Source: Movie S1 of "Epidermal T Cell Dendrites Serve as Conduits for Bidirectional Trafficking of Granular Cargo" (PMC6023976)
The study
The authors label intracellular granules of dendritic epidermal T cells (DETCs), γδ T cells with a mid-body in the basal epidermis and long projections (dendrites), in the ear skin of living, anaesthetised mice. They film how the granules behave in intact, unwounded skin.

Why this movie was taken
It is part of the basic description of lysosomes in these cells. The mouse is a healthy IL2p8-GFP reporter, in which only DETCs are GFP-positive in the epidermis; GFP is shown in blue. LysoTracker Red DND-99, which stains lysosomes, was injected intradermally 1 h earlier and is shown in yellow, only where it falls inside the GFP-positive cell. The movie opens with a title card. The caption also mentions depth colour coding (apical layers purple), arrowheads on apical parts and arrows added by the authors. Confocal stacks were taken every 10-30 s (exact interval for this movie not stated); the printed clock reads 851 s at the end. Scale bar 5 µm.

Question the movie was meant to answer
How do the lysosomes and the shape of a DETC behave over time in undisturbed skin, and where in the cell are the lysosomes found?

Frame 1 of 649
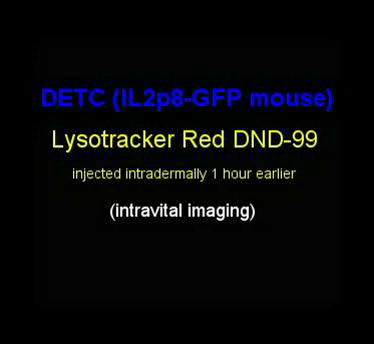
Dendritic epidermal T cells are γδ T cells that live among the keratinocytes of mouse epidermis. Each has a mid-body in the basal layer and long dendrites; in other work many of these point apically, their tips held at keratinocyte contacts where T-cell receptors cluster, while the cell itself stays put. This lets a stationary cell survey its neighbours for stress or damage. Its lysosomes are acidic compartments that degrade cargo and, in lymphocytes generally, can be secretory, carrying effector proteins that motors move along microtubules toward a contact site. Where they sit could therefore indicate where the cell digests material or is prepared to release it.

GFP fills the T cell and reports its shape. LysoTracker, a weak base trapped by protonation, reports acidity, so it marks late endosomes and acidic granules as well as classical lysosomes, and does not reveal their contents. Showing it only inside the GFP volume excludes keratinocyte lysosomes. The movie asks whether these compartments stay near the mid-body or enter the dendrites, and how mobile they and the dendrites are without a wound.

This opening title card confirms the reporter, the dye given 1 hour earlier and intravital imaging, but no cell is visible yet, so the resting state cannot be judged.

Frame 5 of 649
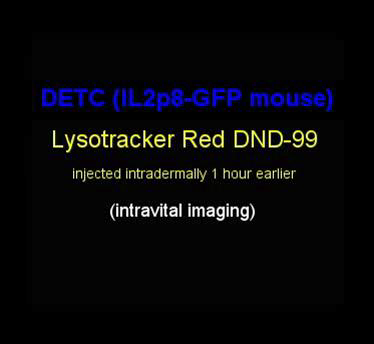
The T cell and its lysosomes are still not on view: the title card is unchanged, so this interval says nothing about dendrite shape, lysosome position or movement, and no biological time can be counted from it.

The one condition worth carrying forward is the hour between dye injection and imaging. That delay probably lets LysoTracker diffuse from the dermis into the epidermis and accumulate in compartments that are already acidic, so the first cell images should show a loaded, roughly steady population rather than organelles still filling with dye. The injection is itself a small needle injury to the dermis, so "undisturbed" here means unwounded epidermis at the imaged site, and a mild response to the injection cannot be excluded in advance.

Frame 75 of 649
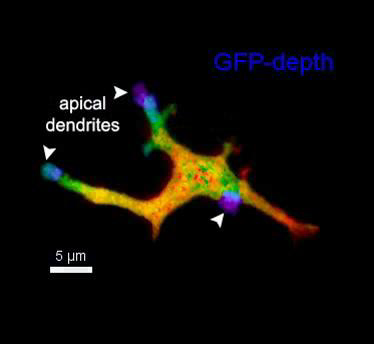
The T cell spreads in three dimensions, with a mid-body at one deep level and dendrites that climb toward the skin surface. The depth-coded GFP shows this: two long dendrites first run level with the mid-body, then rise at their tips. A third apical part, beside the mid-body, looks short in projection because it probably climbs steeply between keratinocytes. A further dendrite, about 10 µm long, stays at or slightly below mid-body level, so not every projection is apical. The cell spans roughly 30 µm, enough for one stationary cell to touch several keratinocytes at more than one level.

The blunt apical ends fit the anchored, receptor-rich contacts described in other work, whereas the thin side spikes are probably actin-based protrusions sampling nearby surfaces; neither receptors nor actin is labelled here. This single view encodes depth, not time, so it shows no movement, and LysoTracker is not displayed. It supplies the map for asking whether lysosomes occupy the apical or basal dendrites.

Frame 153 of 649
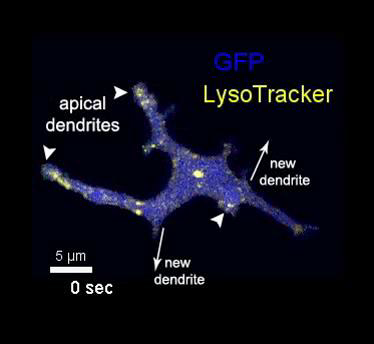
The T cell already holds acidic compartments far from its mid-body at the start of the recording. LysoTracker puncta sit within a few micrometres of both long apical tips, a small one lies in the third apical part, and a pair marks the base of the longest dendrite. The largest, brightest spot remains in the mid-body, probably several organelles clustered near the microtubule-organising centre, which is unlabelled. The deeper dendrite has only a weak spot near its end, so the distribution favours apical tips without excluding the basal one; fine speckle in thin regions is too close to noise to count.

Microtubule motors probably delivered these organelles, placing degradation or possible secretion near keratinocyte contacts, but one time point cannot show transport or release. The outline matches the depth map, which therefore probably represents time zero. The "new dendrite" arrows anticipate growth from two sites that now bear only short spikes; no extension has occurred yet.

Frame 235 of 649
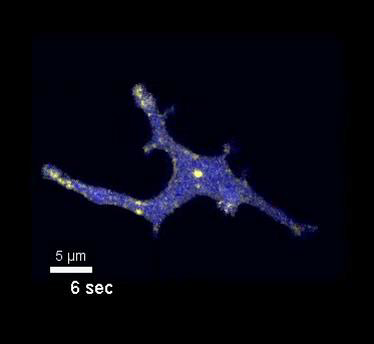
The T cell keeps its shape and most of its acidic compartments in place over the first 6 seconds. The large LysoTracker spot in the mid-body and the pair at the base of the longest dendrite stay within about half a micrometre of where they were. In other cells, motors carry lysosomes at up to about 1 µm per second, so steady transport would have moved them several micrometres. They are therefore probably paused, tethered or shuffling back and forth.

In the two long apical tips, the puncta are spaced slightly differently but remain in the same terminal few micrometres. That could be short local movement, though changes in depth or noise would look similar. The distinct punctum in the third apical part is now diffuse speckle, so its identity as a single organelle is less certain; this is not evidence of release.

Neither marked site has begun a new dendrite: both still carry only short spikes, as expected if extension takes minutes rather than seconds.

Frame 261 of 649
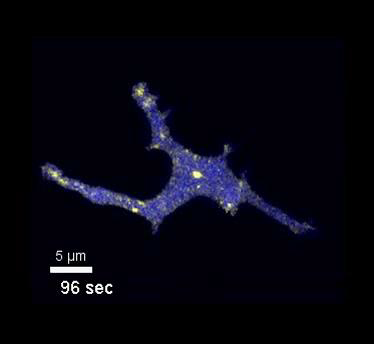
The T cell holds its shape for a minute and a half, while its acidic compartments shift locally instead of travelling between mid-body and dendrites. The large LysoTracker spot in the mid-body stays put. At the base of the longest dendrite, one of the paired compartments creeps about 0.8 µm tipward by 38 seconds, then stalls and drifts slightly back while its partner barely moves. That slow, reversing motion suggests tethering or brief, opposing pulls by kinesin and dynein, though neither motor is labelled.

Both long apical tips keep acidic puncta, so their occupancy is sustained. Changes in spot number there are hard to separate from depth shifts and noise. A punctum repeatedly reappears in the third apical part, so its earlier loss was probably fluctuation. The deeper dendrite's weak terminal spot fades, strengthening the apical bias.

Side spikes on the upper dendrite shorten slightly, as labile actin protrusions might, but no new dendrite has formed.

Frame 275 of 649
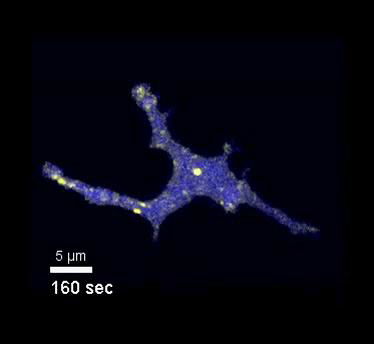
The T cell begins to remodel one edge while the rest of its body stays anchored. A thin spike beside the base of the longest dendrite lengthens by about 0.8 µm, mostly between 108 and 140 seconds, then roughly holds. That burst of 1-2 µm per minute fits actin polymerisation pushing a filopodium-like probe between keratinocytes. It could mature into a dendrite or retract; no distinct LysoTracker punctum has entered it, so lysosome entry did not accompany this first extension.

At the tip of that longest dendrite, acidic signal at the very end weakens while a spot 1-2 µm behind it brightens. The compartments have probably shifted slightly back and clustered, although refocusing in depth could contribute; fading at the tip alone does not show secretion. The mid-body cluster and the pair at the dendrite's base move less than half a micrometre, supporting confinement over sustained transport. The other apical tip stays occupied but more diffusely, and the deeper dendrite still lacks a clear punctum.

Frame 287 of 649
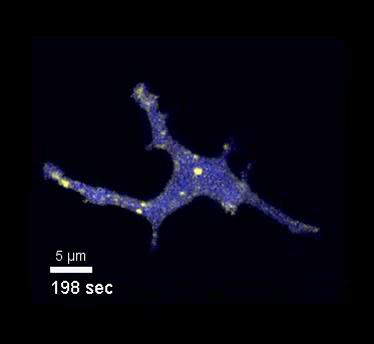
The T cell resumes extending the thin process beside the base of its longest dendrite, adding about 1.3 µm in 38 seconds. The hold reported earlier was therefore a pause, and immediate retraction looks less likely. Growth is concentrated between 166 and 185 seconds, at roughly 3 µm per minute, then slows, as expected if actin polymerises in bursts while the tip finds space between keratinocytes. The process is now roughly 3.5 µm long but still very thin, and its far end carries faint GFP without a distinct LysoTracker punctum. Cytoplasm and membrane thus advance before any resolvable acidic compartment enters, so lysosome delivery does not appear to be needed for this growth. On the opposite side of the mid-body, a fainter spike near the root of the deeper dendrite also gains about 0.7 µm.

Near the longest dendrite's tip, the acidic cluster spreads into two spots about 1 µm apart at 166 seconds, then draws together again slightly closer to the mid-body. This is probably local shuffling, since the basal pair and mid-body cluster barely move. A small compartment becomes clearer between mid-body and dendrite, perhaps by shifting in depth; its origin cannot be traced.

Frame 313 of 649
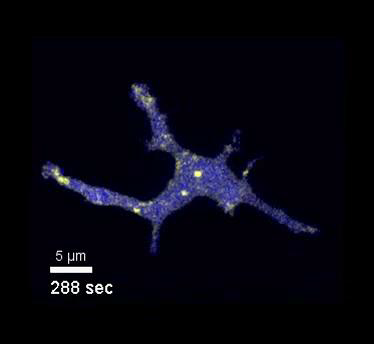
The T cell is now probing from more than one place: as the thin process beside the longest dendrite slows, gaining only about 0.4 µm net in 90 seconds after a small dip, the opposite side of the mid-body becomes more active. Near the root of the deeper dendrite, a broken, faint spike becomes a continuous thin process and reaches about 1 µm farther, mostly before 270 seconds. A neighbouring spike seems to lengthen only at the end, so that gain is provisional. Such local, staggered growth suggests independent actin-driven probes between keratinocytes.

By 288 seconds a bright LysoTracker spot lies about 1 µm inside the newly extended process, after weaker signal near its base at 256 seconds. An acidic compartment may have entered, but acid signal from an adjoining keratinocyte could leak into so thin a GFP volume.

In both long apical tips acidic signal redistributes: in the longest dendrite it edges back until about 275 seconds, then lies roughly 0.6-1 µm nearer the end, while in the other it leaves the extreme tip and gathers just over 1 µm behind. The mid-body cluster stays confined. A compartment near the longest dendrite brightens in place, while one of the basal pair fades, possibly through changes in depth or acidity.

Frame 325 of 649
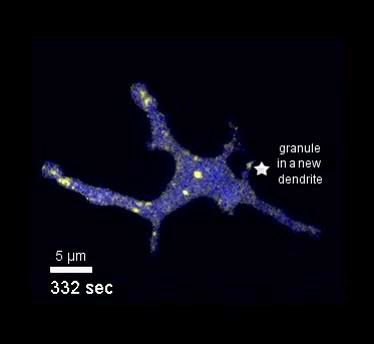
The T cell appears to move an acidic compartment outward inside its newest process, near the root of the deeper dendrite. LysoTracker signal sits near the process base until 300 seconds, lies about 1 µm farther out by 313 seconds, and stays in that distal part to 332 seconds. Movement along the process makes leakage from a keratinocyte less likely, although the compartment was not tracked continuously through the step. Brief motor transport along a microtubule or coupling to actin could explain the move; neither is labelled.

The process does not grow meanwhile: its faint tip retracts by about 0.5 µm, leaving the compartment near the end, so arrival has not yet secured extension. The neighbouring spike keeps its fragmentary gain.

A punctum also becomes distinct in the thin process beside the longest dendrite, after that process had already lengthened, consistent with lysosomes following protrusion. The faded member of the basal pair stretches along the dendrite and by 326 seconds resolves into two spots about 1.2 µm apart, one nearer the tip and one nearer the mid-body. It was therefore probably two overlapping compartments pulled in opposite directions, although fission of one would look the same. The main mid-body cluster remains confined.

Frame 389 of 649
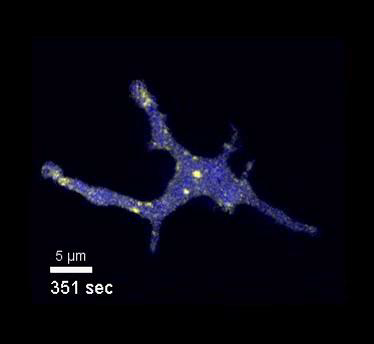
The T cell keeps its newest process in place for another 19 seconds, but the acidic compartment inside it becomes harder to resolve. At 332 seconds, held on screen while the authors mark "granule in a new dendrite", LysoTracker is concentrated near the tip. By 351 seconds the tip has hardly moved, yet the signal there is paler and more spread out. The organelle may have shifted in depth, become less acidic, or slipped into noise in such a thin volume. Dimming alone does not show release, and its continued residence is now less certain.

The punctum in the process beside the longest dendrite also fades without that process shortening, so these probes do not visibly depend on a bright compartment to persist over seconds. The neighbouring spike looks more continuous but no longer, so its earlier fragmentation was partly weak GFP signal.

The mid-body cluster stays confined, and the two spots that separated at the longest dendrite's base keep their distance, beside the unchanged third one. In the shaft of the other long apical dendrite, a faint compartment is edging toward the tip, by about 0.3 µm here, too little to call transport yet.

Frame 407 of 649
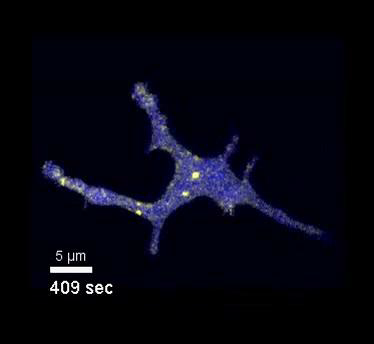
The T cell carries an acidic compartment slowly outward along the shaft of its upper apical dendrite, by about 0.8-0.9 µm over this minute, continuing the drift that began earlier. The shape of the dendrite holds, so the organelle is moving within it. About a micrometre per minute is far below motor speed, so brief kinesin pulls broken by pauses are a plausible cause; no motor is labelled.

The newest process keeps its compartment for at least part of the interval, so the earlier fading was probably a lapse in detection. LysoTracker becomes distinct near the tip by 364 seconds, is sharpest at 371, then weakens until no clear punctum remains at 409. Meanwhile the process gains about 0.5 µm, so persistence again does not require a bright compartment.

The neighbouring spike loses close to a micrometre of faint tip, then persists as a shorter, more continuous process, while the deeper dendrite's tip creeps out by nearly 1 µm without a clear punctum. These differences fit independent actin turnover.

The mid-body cluster stays confined. At the longest dendrite's base, one compartment edges about 0.4 µm toward the mid-body and the mid-bodyward of the two recently separated spots fades. The longest dendrite's tip retains its signal; the other tip grows more diffuse.

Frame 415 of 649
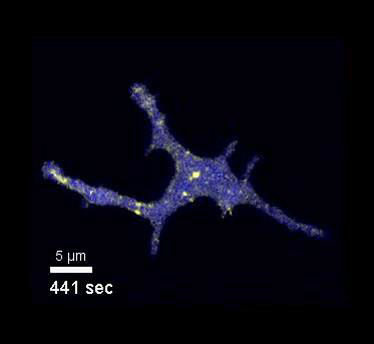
The T cell rearranges acidic compartments within its mid-body while its overall shape holds. The LysoTracker cluster there, compact at 409 seconds, becomes lopsided and by 435 seconds has a smaller spot on its side toward the longest dendrite, still attached at 441. This supports the earlier guess that the cluster contains several organelles. One may be edging away along a microtubule, although a change in depth could also separate them; it has not left.

The compartment travelling up the other apical dendrite advances about another 0.6 µm by 428 seconds, brightens and then stops. It has moved roughly 2 µm tipward since 300 seconds, the clearest directed movement so far, and it halts well short of the tip. Intermittent motor pulling that ends in tethering would produce this.

In the longest dendrite's tip, the acidic signal lengthens from one spot into a streak of nearly 2 µm reaching farther toward the end, probably by local spreading of compartments.

The newest process keeps its length without a clear punctum, while its neighbour shortens by about 0.5 µm. The basal pair stays in place, again consistent with tethering.

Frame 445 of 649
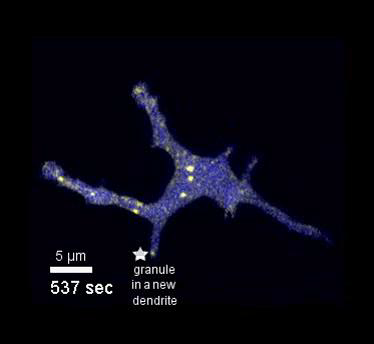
The T cell separates the acidic compartments of its mid-body cluster into two distinct bodies, confirming that the cluster held more than one. They look compact at 460-473 seconds, become lobed at 486, and by 537 lie about 1.2 µm apart, the larger shifted toward the upper apical dendrite. A micrometre in about a minute is far below typical motor speed, so this is probably intermittent, tethered movement; neither has entered a dendrite.

In the thin process beside the longest dendrite, LysoTracker gathers at the tip from about 505 seconds and forms the granule the authors mark at 537. Earlier puncta were flickering, so its path is uncertain, but the process had lengthened minutes before and hardly grows now, supporting lysosomes following protrusion.

Acidic signal in the longest dendrite's tip contracts, spreads and contracts again, as local shuffling would. Near the deeper dendrite, the spike closer to the mid-body shortens by nearly 1 µm while its neighbour roughly holds, so probes keep turning over independently.

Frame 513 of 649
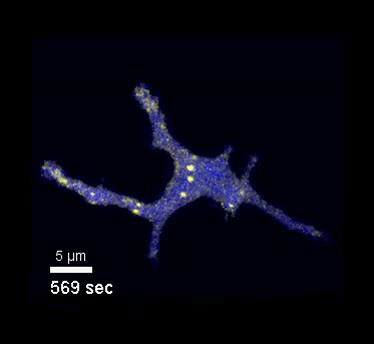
The T cell holds its shape for another 32 seconds while acidic signal at its tips redistributes and the deeper compartments stay tethered. The two separated mid-body bodies remain about 1.2 µm apart over this interval, and neither has headed into a dendrite. The basal pair and the mid-shaft compartment of the longest dendrite also stay in place, while the compartment that had climbed the other long apical dendrite slips back by about 0.3 µm.

The granule marked at the tip of the process beside the longest dendrite is no longer distinct at 569 seconds, yet the process keeps its length, with a faint GFP tip perhaps slightly farther out. As in the other new process, a bright compartment at the tip is transient; movement, depth or loss of acidity could each explain it, and release is not shown.

LysoTracker again extends toward the end of the longest dendrite and spreads back from the other apical tip. A punctum reappears in the third apical part, supporting repeated occupancy, and a second one stands out beside its root, next to the deeper dendrite. Weak signal also returns near the deeper dendrite's end, so the apical bias is not absolute.

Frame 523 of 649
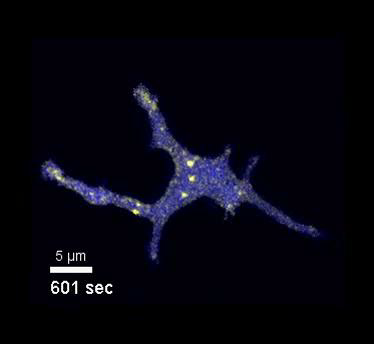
The T cell pulls its two mid-body acidic bodies farther apart, from about 1.3 to 1.8 µm. The gap has barely changed at 575 seconds, then widens over the next 20 seconds, mainly because the larger body edges about 0.5 µm toward the shorter of the two long apical dendrites. Its partner and the third mid-body compartment barely move, so this is selective displacement rather than drift of the whole cell. A microtubule motor working against a tether is a plausible cause, though the body remains outside the dendrite.

LysoTracker returns at the tip of the process beside the longest dendrite from about 575 seconds, weaker than the granule marked earlier but in the same place. The acidic compartment was therefore probably still there and had become hard to detect, rather than having been released. Both newer processes essentially hold their length.

Acidic signal in the longest dendrite shifts from a spot behind the tip to a streak nearer its end, while in the other long dendrite it stays spread over the terminal micrometres, again local redistribution. The third apical part loses its bright punctum, though the one beside its root persists, and the deeper dendrite loses its weak terminal signal, so occupancy there remains intermittent.

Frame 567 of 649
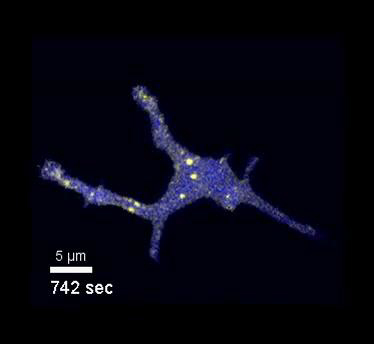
The T cell keeps rearranging its acidic compartments. The gap between the two mid-body bodies grows to about 2.3 µm by 627 seconds, then shrinks to 1.6 µm because the more central body steps about 0.5 µm toward its partner between 646 and 671 seconds; it recovers to 1.8 µm, so there is no net gain. The third mid-body compartment only creeps, by about 0.3 µm toward the longest dendrite after 671 seconds. Reversing, stepwise motion fits brief motor pulls and re-tethering.

The compartment beside the root of the third apical part behaves differently. It drifts about 0.7 µm toward that part by 690 seconds, waits, and by 742 seconds is replaced by a spot about 1 µm nearer, probably the same organelle moved within one 6-second step. A punctum nearer that part's tip persists. The compartment partway along the upper apical dendrite, which had slipped back, becomes undetectable from about 633 seconds.

The spike on the mid-body surface loses nearly 1 µm, mostly between 640 and 690 seconds, and fine spikes on the third apical part withdraw by about 710. Both newer processes keep their length, the one beside the longest dendrite bearing a tiny hooked probe at times. In the longest dendrite's tip, acidic signal becomes patchy and shifts back.

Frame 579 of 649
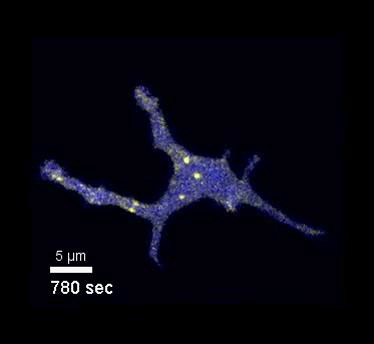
The T cell brings an acidic compartment into its third apical part. The spot that had just left the root of that part advances a further 0.6 µm or so by 767 seconds and comes to lie about 0.6 µm from the punctum already near the tip; the root is left empty. The path from root to tip region was about 1.4 µm in half a minute, and longer in depth because this part climbs. Motor transport toward a keratinocyte contact is a plausible reading. By 780 seconds the two signals blur together, which does not establish release.

Probing resumes at two tips. From the end of the process beside its longest dendrite, a much finer extension lengthens by about 0.7 µm between 748 and 767 seconds, then stalls. The deeper dendrite's end gains about 0.8 µm, also mostly between 748 and 767 seconds. Short bursts followed by holds again suggest actin-driven sampling of gaps between keratinocytes. Neither carries a clear LysoTracker punctum.

Near the longest dendrite's tip, acidic signal shifts about 1 µm back toward the end, so its earlier rearward shift was reversible. The two mid-body bodies reach about 2.2 µm apart, while the third and the basal pair stay tethered. Puncta in the other long apical tip become indistinct.

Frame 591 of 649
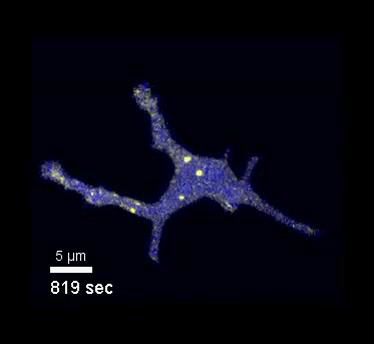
The T cell draws back, for now, the two probes it had just sent out. The fine extension at the end of the process beside the longest dendrite shortens by about 0.4 µm, mostly between 793 and 812 seconds, leaving a stub, while the deeper dendrite's tapered tip fades and shortens by about 0.5 µm. Actin disassembly without a stabilising contact is a plausible cause, although a tip leaving focus would look similar. The thicker process behind the lost extension stays in place, so it is evidently the more durable structure.

The compartment that entered the third apical part remains there. It resolves again beside the resident punctum between about 793 and 799 seconds, then the two lie too close to separate, so the entry was not a brief excursion.

The central mid-body acidic compartment edges about 0.4 µm, yet its gap from its neighbour remains near 2.2 µm; the third and the basal pair hold still, as local, tethered movement would predict. At the longest dendrite's tip, LysoTracker spreads from a compact spot into a diffuse streak after 799 seconds. That repeats earlier cycles of local spreading, or shifts in depth, and does not show release.

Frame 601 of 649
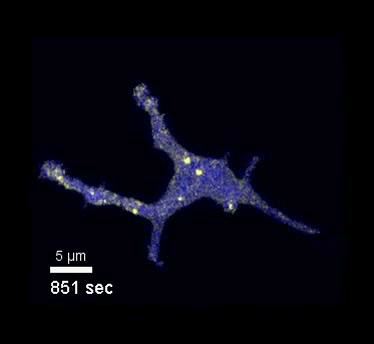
The T cell sends its fine probe out again from the stub at the end of the process beside its longest dendrite. The tip advances about 0.5 µm by 831 seconds, then holds as a small hooked nub. Such retraction and regrowth at one site fits repeated actin sampling from a durable base, and again no distinct LysoTracker punctum leads the extension. The thin spike on the upper mid-body shortens by about 0.5 µm meanwhile.

In the third apical part, the compartment that came in from the root and the one already near the tip draw together, and from 844 seconds form a single bright punctum. They have probably clustered; fusion cannot be told from overlap in projection. This places acidic material delivered from the mid-body side beside the likely keratinocyte contact.

One of the basal pair steps about 0.5 µm toward the mid-body between 819 and 825 seconds, undoing a slow tipward drift, and the mid-body compartments remain confined. Acidic signal stays near the longest dendrite's tip.

By the end of this 851-second recording, the T cell body has stayed anchored, with small probes turning over and acidic compartments mostly shuffling locally, with occasional short directed moves.

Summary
This dendritic epidermal T cell surveys the epidermis from a fixed position, holding its mid-body and two long apical dendrites in place while small processes turn over. GFP shows the main shape persisting from 0 to 851 s. A process beside the longest dendrite grew mainly between 108 and 204 s and persisted. Another, near the root of the deeper dendrite, extended mostly between about 160 and 270 s and also persisted, while a neighbouring mid-body spike lengthened and then almost disappeared. Actin probably drives these probes, but it was not labelled.

LysoTracker marked acidic compartments in the mid-body, along the longest dendrite and near the apical tips from the start. Most shuffled by about a micrometre or less, probably through brief motor pulls against tethers. Two moved farther toward apical sites: one advanced about 2 µm along the upper apical dendrite from 300 to 428 s, then parked and partly slipped back; another moved about 1.4 µm from the root of the third apical part into it between 735 and 767 s. The mid-body cluster separated into two bodies between 486 and 537 s, and these ended about 2 µm apart. Acidic puncta appeared in both new processes, marked by the authors at 332 and 537 s, and came and went without the processes collapsing.

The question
Partly answered. In this cell, the body and long dendrites stay anchored while small processes change. Acidic compartments occupy the mid-body, the longest dendrite's base and shaft, the upper apical dendrite's shaft, and the apical tips; the basal dendrite shows only weak, intermittent signal. Frame 75 gives the depth map, frame 153 the starting distribution, and frames 261, 389, 513 and 601 the persistence and local change. The interval from 300 to 428 s (frames 317 to 411) shows slow tipward movement, and 735 to 767 s (frames 565 to 575) shows entry into an apical part, with one step inferred from a spot vanishing as another appeared. The granules marked at 332 and 537 s support occupancy of new processes, though delivery was not tracked continuously. One cell and about 14 minutes cannot establish typical behaviour, or how often such moves or longer ones occur. LysoTracker does not identify contents, and fading cannot show secretion.

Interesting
1. Two new processes persisted while a neighbouring spike was lost. Contact with a keratinocyte might stabilise some probes. The different fates are clear, but the cause is a guess. Imaging F-actin, microtubules and keratinocyte membranes together would show whether contact or microtubule entry precedes survival.

2. A bright acidic punctum became distinct only after each new process had lengthened, and its later fading did not cause collapse. Lysosomes may follow growth rather than initiate it. Confidence is moderate for the order but low for function, because dim organelles could be missed. LAMP1-fluorescent protein with faster imaging, plus blocking Arl8-kinesin transport, would test this.

3. Movement was selective: the mid-body cluster split, one compartment crept about 1 µm toward the longest dendrite's base after 351 s, one basal spot resolved into two, and two compartments moved toward apical sites while neighbours stayed put. The apical moves averaged from about 1 to 3 µm per minute, far below motor speed, so intermittent pulls against tethers are likely. In other cells, Arl8 can link lysosomes to both kinesin and dynein, which may compete (PMC9452499). The displacements are clear; the mechanism is uncertain. Labelling centrosomes and microtubules, with dynein or kinesin inhibition, would test it.

